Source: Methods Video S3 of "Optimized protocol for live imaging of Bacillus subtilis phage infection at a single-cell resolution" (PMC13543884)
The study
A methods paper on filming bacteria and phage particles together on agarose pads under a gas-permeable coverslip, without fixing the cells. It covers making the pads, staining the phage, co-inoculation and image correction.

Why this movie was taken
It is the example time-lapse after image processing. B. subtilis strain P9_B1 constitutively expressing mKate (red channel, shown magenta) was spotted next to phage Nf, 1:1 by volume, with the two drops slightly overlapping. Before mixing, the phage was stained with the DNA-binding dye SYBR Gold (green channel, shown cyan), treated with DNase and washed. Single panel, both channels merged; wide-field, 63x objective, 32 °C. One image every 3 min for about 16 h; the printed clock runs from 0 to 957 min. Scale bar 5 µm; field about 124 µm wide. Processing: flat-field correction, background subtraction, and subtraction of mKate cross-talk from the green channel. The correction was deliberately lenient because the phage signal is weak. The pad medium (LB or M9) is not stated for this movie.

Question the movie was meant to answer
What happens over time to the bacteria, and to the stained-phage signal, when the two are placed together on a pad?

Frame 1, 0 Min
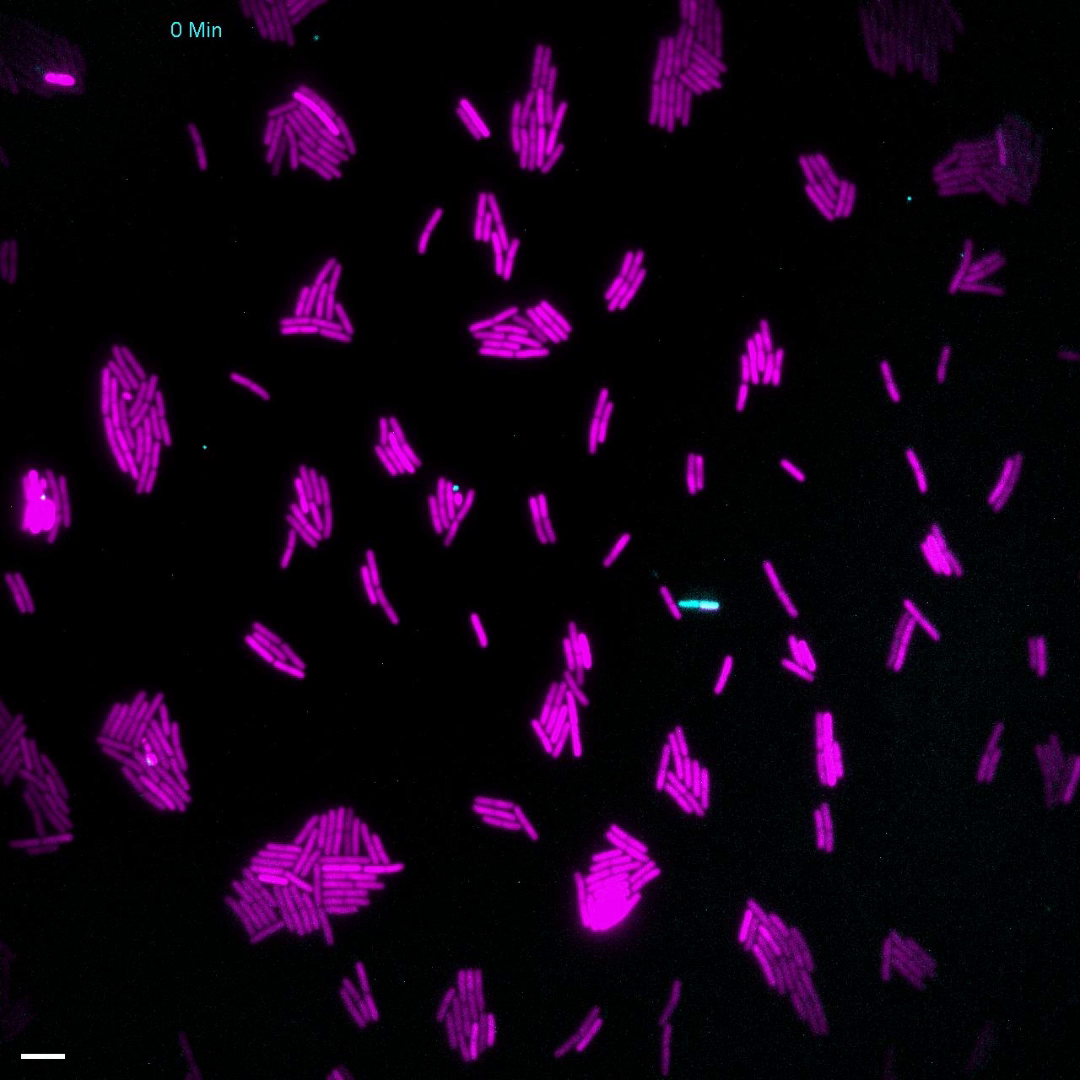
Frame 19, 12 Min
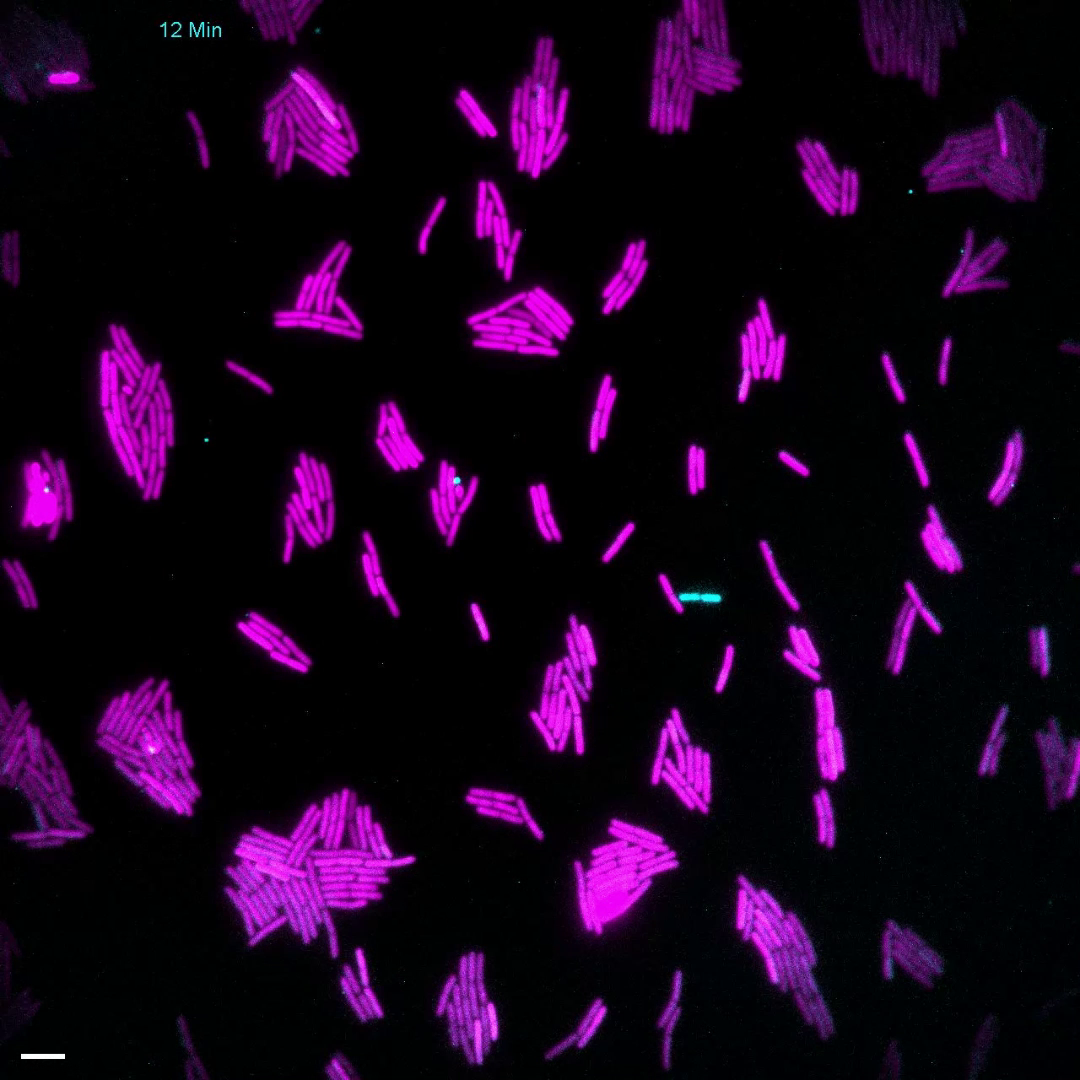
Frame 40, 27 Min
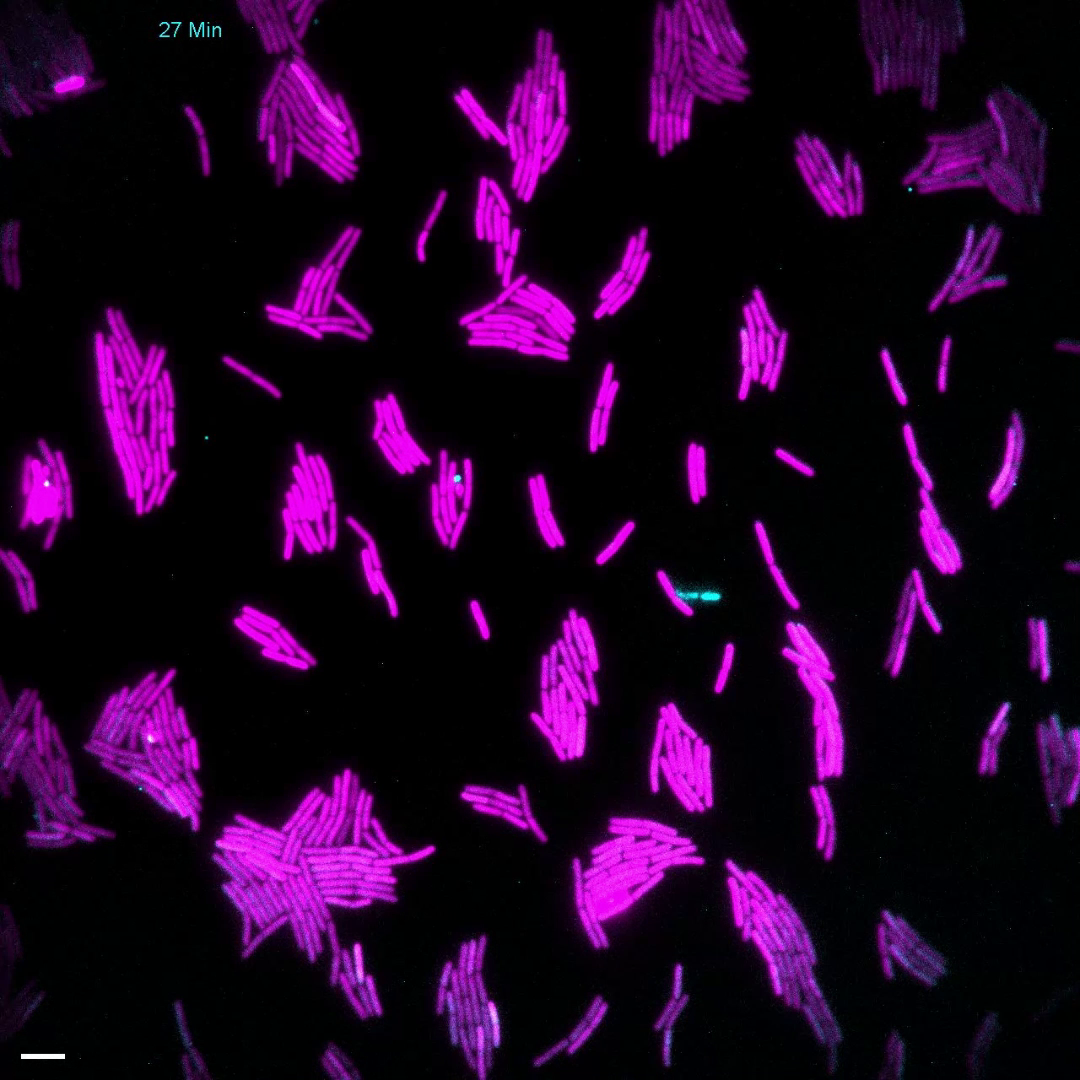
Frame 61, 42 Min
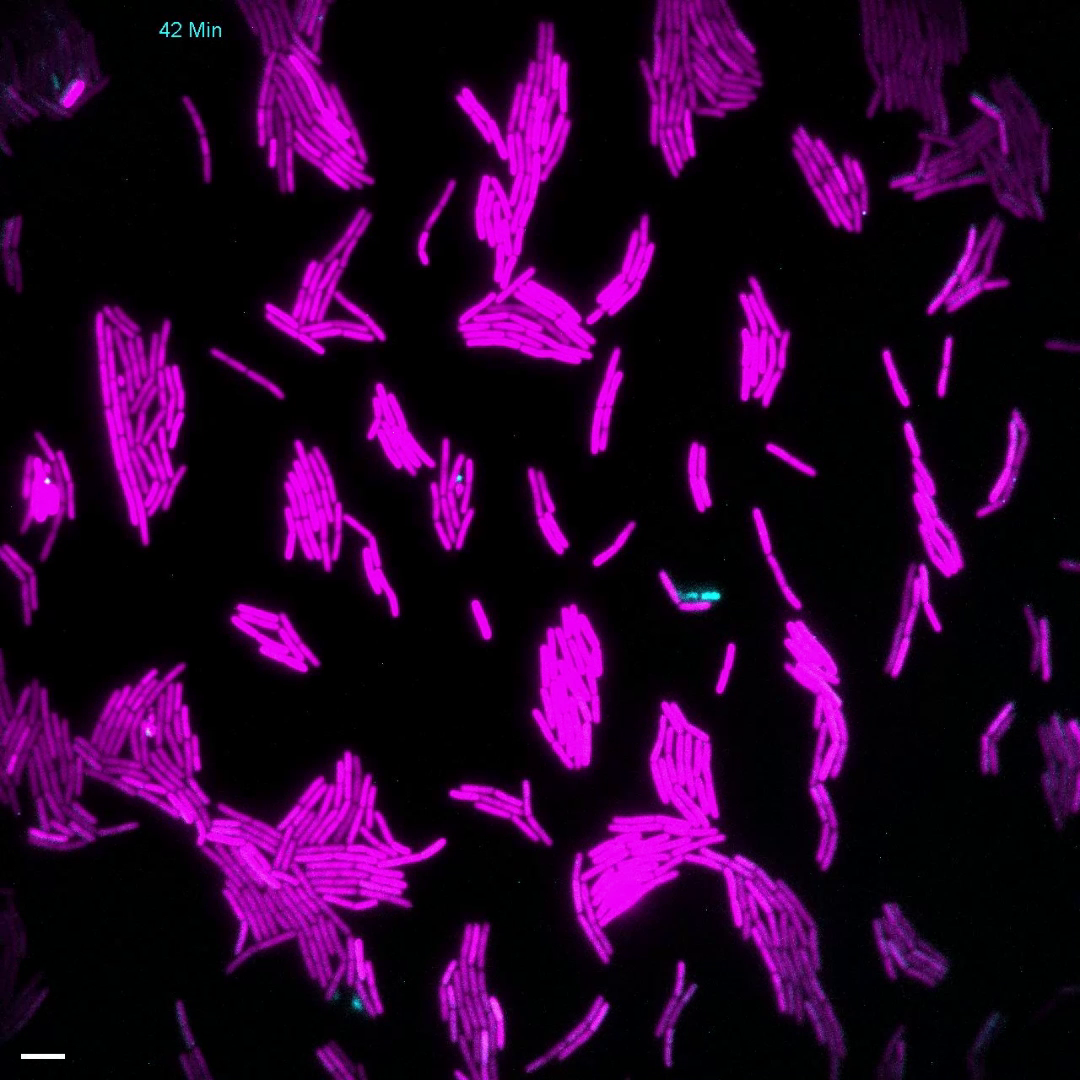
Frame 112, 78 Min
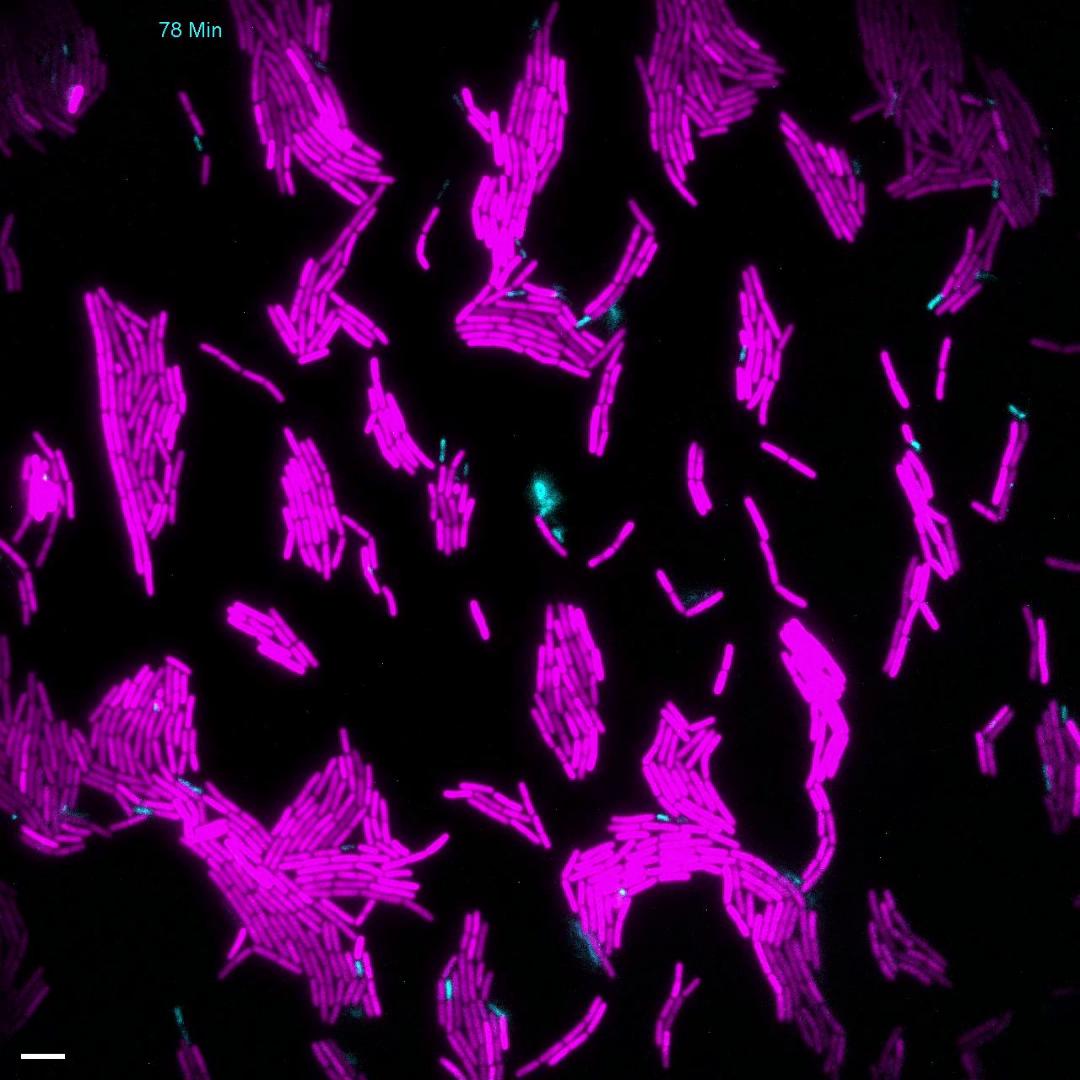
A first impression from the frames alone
Early green puncta sit at the places where long-lasting compact bodies are later seen. In the frames, green or double-positive puncta lie inside the small central group and the left lobe from the start, and inside the arched colony at 54 to 81 min. Each site later holds a compact, bright mKate body that persists while the surrounding rods disappear. The left-lobe spot drifts steadily toward the later position of its body. The notes treated puncta and bodies mostly separately. Inference: many immobile puncta may be dye on spore coats, autofluorescence or residual cross-talk rather than phage. A stranger alternative is phage particles or phage DNA held on or in dormant cells. In other work, genomes of phi29-type phages can be trapped in spores and replicate after germination. If the overlap holds, counting puncta as adsorbed phage would be wrong.

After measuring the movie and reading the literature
Some green dots sit beside spore-like bodies
In one film of bacteria being killed by a virus, two of four early green dots in colonies can be clearly separated from the long-lasting compact red body at the same place: each dot lies a little over one micrometre away, travels with the body for over an hour, then fades while the body stays.

First, the limits. No phase contrast, spore marker, dye-only time-lapse or unclipped raw channel is available, so what the dots and bodies are made of is untested. Everything comes from one movie.

The first reader saw green dots at sites where compact red bodies later stand out, and suspected one stained object. The place match is real. The identity fails where it can be checked.

At 0 min bright puncta sit in the central group, the left lobe and at the left-margin clump, and in the authors' raw green image. A fourth brightens in the arch at about 48 min as a saturated red mass clears. Compact bodies remain at these sites for hours without growing.

In two of the four sites dot and body separate clearly. The central body is an oval already present in frame 1, with the dot 1.15-1.60 um away for about 75 min. In the left lobe the dot rides on a fading double-positive blob; the oval that survives is its neighbour, 1.31-1.67 um away. These offsets rest on hand-placed seeds and overlays; automatic tracks jumped to other objects and gave smaller left-lobe and larger arch values. The arch pair is seen by eye only, and the margin pair is unresolved. Dots fade at about 75-120 min while bodies stay.

Several findings cut against a general rule. Two of five bodies, tall left and top left, lack a bright dot, though weak green lies near the second. At 54 min three green spots at or near colonies have no later body, against four that do. At 0 min two more, one dim and one at a colony edge, also lack one, and two look isolated. Weak green later appears on the arch body itself. Colony dots at frame 1 overlap the largest spots in the phage-only film.

My best account, about 45%, is a carried-over spore or forespore (culture history) beside dye-binding remains of a dead cell. One bright rod does collapse to a compact body at about 102-111 min. A phage clump lodged by chance, about 32%, remains a serious rival: adjacency is rare over the whole colony mask (1.1%) but not within the two colonies (25% and 8%), and the radius was chosen afterwards.

The paper shows the dots and arrows one group without explaining it; no passage read mentions spores. Genome entrapment in spores is known but nothing here supports it. The modest lesson: a fixed dot in a colony at time zero should not be counted as adsorbed phage without a spore marker and a dye-only time-lapse.

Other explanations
1. Phage clump or adsorbed phage lodged by chance next to a body: about 32%. For: stained phage were added; isolated spots of similar brightness exist; frame-1 sizes overlap; puncta without bodies exist. Against: colony puncta look wider by 15-22 frames (clipping and cross-talk inflate this); adjacency to rare bodies, but post hoc.
2. Dye on the spore coat, a shed coat, or spore autofluorescence: about 10%. Against the body itself: centre offset exceeds half its length in the two clear pairs, and most bodies are dark in green. A shed coat or husk beside the body is not excluded. Late weak green on the arch body is the one counter-case.
3. Residual mKate cross-talk: about 5% for the early puncta. Against: displaced from the red body, and the tall-left body has no processed green. It may explain the late arch green.
4. Phage or phage genomes held in or on dormant cells: about 5%. Against: green lies outside the body and disappears; no germination or delayed lysis tested.
5. Something else: about 3%.

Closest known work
Nearest opened: PMC13543884 (source), which shows the puncta and warns of false-positive dye signal. Left as new: only that in two clear cases the punctum lies beside, not on, a persistent compact body.
PMC9429907 (opened, passages): phage-genome entrapment ('virospore'), phi29 in sporulating B. subtilis; the genome is inside the spore there, the green is outside the body here.
PMC13561409 (opened): commentary on phage fronts triggering sporulation and entrapment; other phages, no stained particles beside bodies. Its original, PMC12991052, was not in the open collection.
PMC10653816 (opened, passages): thioflavin T binds the spore coat; different dye and geometry.
PMC10670878 (not opened, abstract only): the mother cell dies as sporulation completes.

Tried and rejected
Automatic red back-tracking slipped onto neighbouring rods (central, arch, top-left) or the adjacent blob (left lobe); its offsets were dropped for seeded peaks and overlays. Automatic counts at 12-42 min were swamped by whole-rod cross-talk and after about 78 min by stained rods, so an unbiased count of puncta with and without bodies over time was not obtained. Distance of every small spot to its nearest cell was not measured; its on-cell flag includes the spot's own red. Brightness comparison with mmc3 was rejected because display scaling differs. The margin punctum's partner could not be resolved.

